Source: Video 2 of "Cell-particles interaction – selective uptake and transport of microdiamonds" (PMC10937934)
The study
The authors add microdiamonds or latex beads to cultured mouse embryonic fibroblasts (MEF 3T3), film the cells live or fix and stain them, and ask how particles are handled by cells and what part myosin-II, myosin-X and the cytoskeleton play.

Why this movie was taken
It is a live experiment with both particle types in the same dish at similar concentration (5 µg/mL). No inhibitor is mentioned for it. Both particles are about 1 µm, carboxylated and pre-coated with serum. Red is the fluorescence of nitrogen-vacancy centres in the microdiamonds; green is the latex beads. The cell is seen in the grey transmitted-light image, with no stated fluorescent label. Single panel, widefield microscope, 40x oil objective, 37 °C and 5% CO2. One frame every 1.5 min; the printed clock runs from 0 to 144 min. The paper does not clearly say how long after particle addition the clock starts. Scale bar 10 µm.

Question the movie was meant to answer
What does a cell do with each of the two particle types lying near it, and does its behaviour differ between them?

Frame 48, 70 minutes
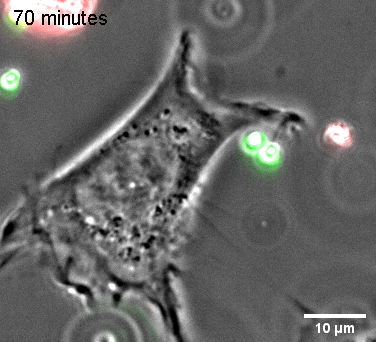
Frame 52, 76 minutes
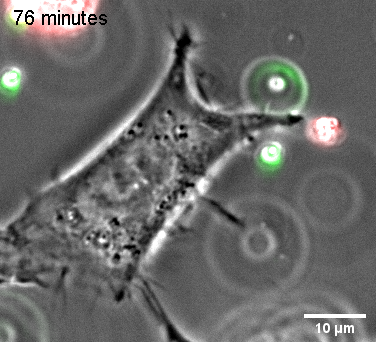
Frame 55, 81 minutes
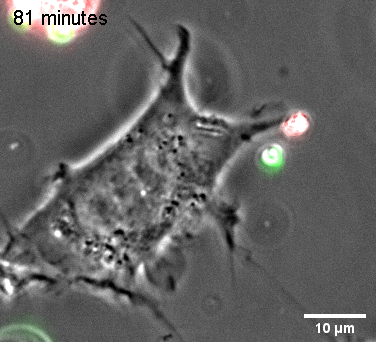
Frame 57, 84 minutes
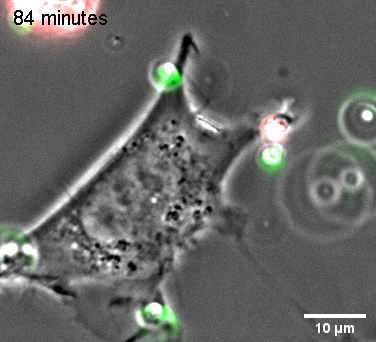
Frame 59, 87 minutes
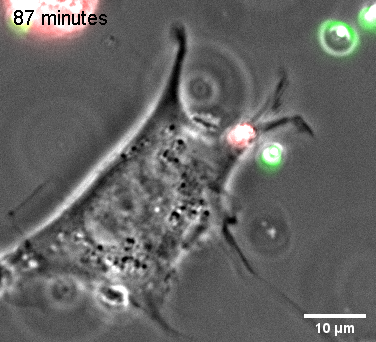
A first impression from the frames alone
Microdiamond is displaced across a visible gap before the process meets it. Seen: the microdiamond, still for more than 70 min, moves sideways and toward the cell by 75-76 min while a gap to the dark process tip remains. It meets the process only later. The settled latex bead hardly moves. Inference: a filopodium or membrane tether too thin to resolve may make first contact, so the effective reach of the cell exceeds its visible outline. This would also make 'no contact' hard to claim for latex. A push from the large suspended body passing at 75 min is an alternative.

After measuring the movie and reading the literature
Diamond particle moves before visible contact with cell
In one recorded case, a diamond particle that had sat still for over 70 minutes moved about 2 micrometres while a small gap still separated it from the nearest visible cell finger; a brief touch between two pictures taken 1.5 minutes apart is the likeliest cause but was not seen.

One fibroblast lies near one settled microdiamond and one settled latex bead. The first reader saw that the diamond moves before the visible process touches it. This is correct, for one event of one. What caused it was not seen: a touch before 75 min is inferred, and the test it needs, labelled membrane at 1-2 s per frame, cannot be run on these files.

The diamond holds its place for 50 frames, within small stage jitter. At 75 min it has moved 2.0 µm and at 76 min another 2.6 µm, while the latex bead beside it stays within a pixel. The dark tip is 2.1 µm from the diamond in frame 51, or about 1 µm counting its faint end, 1.1 µm in frame 52, and in contact in frame 54.

No dark thread fills the gap, although the same measure finds a filopodium in frame 69. But phase halos can hide one, and the camera is slow: a process about 10 µm long is there in frames 68-69 and gone in frame 70. A touch between frames would leave this record. Tip and diamond move down and then up together, and the diamond then travels into the cell. Against a straight pull, the first step is 57-71 degrees off the tip direction; a sideways sweep would fit better.

Video 10 does not repeat it. In 0 of 2 captures does a diamond make its main move across a visible gap; protrusions or the cell edge visibly reach both. One measurement there goes against my reading: 1 of 5 diamonds, the large one, shifted and stayed by about 0.7 µm with no process visible and a floating bead nearby. So small diamond movements can happen without visible contact. The 3 diamonds away from the cell never shift lastingly by more than 0.81 µm, less than the 2.0 µm here.

A knock or flow from the large body that passes only in frame 51 is therefore a real rival. It stays about 23 µm or more away, and a latex bead close to it does not move, but it may have loosened the diamond. I put cell contact at about 75%, flow or knock at 19%.

The paper describes protrusions reaching particles and uptake of diamonds, but I found nothing on motion before contact; Fig. 2c skips the event and Supplementary Fig. 3 shows stills only. Touch-and-pull by filopodia is reported in PMC6032007. An unseen tether is possible but not needed. At 1.5 min per frame, no visible contact does not prove no contact, for this diamond or the latex bead. I score it low.

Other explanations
(1) Flow or a knock from suspended material (about 19%). For: a large body crosses only in frame 51 of 97 by my brightness test, just when the MD first moves; the first step is oblique to the tip; the large Video 10 diamond shifted about 0.7 µm when a floating bead was near. Against: the body's detected edge is no nearer than about 23 µm; the left latex bead, close to the body, stays within jitter, (9.9,90.8), (11.4,92.6), (10.2,91.3) in frames 50-52; 2 of 2 settled latex beads do not move; flow does not explain travel into the cell. It could have loosened a weakly held MD that the cell then took.
(2) Persistent filament or tether too thin to see (about 17%, part of the 75% above). For: gap with no visible link in frames 51-52. Against: filopodia of this cell are visible elsewhere, and halo explains the gap as well.
(3) Unaided loosening, turning or Brownian motion (about 5%). For: the same 0.7 µm shift in Video 10 may be of this kind. Against: still for 50 frames; 3 of 3 diamonds away from the cell show no lasting shift above 0.81 µm.
(4) Stage drift or tracking artefact (about 1%). Against: 2 of 2 latex beads stay in place and the MD keeps moving.

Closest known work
Nearest opened: PMC6032007 (passages): rat basophilic leukaemia cells carrying a fish immune receptor send thin protrusions that touch beads and pull them back, in tens of seconds. Same: reach, touch, pull, faster than one frame here. Differs: opsonised beads, engineered immune-type cell, labelled actin, link visible.
PMC3791455 (passages): macrophage filopodia lasting several seconds up to 2 minutes probe surface-bound E. coli; it cites filopodia of fibroblasts and macrophages as reported to pull targets in, but its own firmly stuck bacteria were not pulled by filopodia. Differs: target and cell.
Kress 2007 (PMC1913848) and Albuschies & Vogel 2013 (PMC3625890) were not available; known only as cited in PMC3791455. PMC6689027 and PMC2518865 not opened (abstracts).
Left as new: only that a fibroblast's diamond moved across a visible gap, once; no new mechanism is shown.

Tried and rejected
Dark thread across the gap (contrast stretch, smoothing, pixel table, column minima): none in frame 51; halo limits the test. Stage drift: rejected with two latex beads. Registration on the top-left cluster gave exactly zero shift throughout and was discarded; the dish pit gave false jumps from passing debris. First Video 10 tracker merged particles and was replaced. My earlier statement that diamonds show no lasting jumps was rechecked with a white-mask tracker: it holds for the 3 diamonds away from the cell only up to 0.81 µm (shifts of 0.6-0.8 µm occur in two of them, the early ones together with the large diamond, so partly drift), and fails for the large diamond (about 0.7 µm at frames 62-63). The large diamond also shifts about 0.7-0.9 µm around frames 90-93, after a filopodium visibly touches it in frame 90.

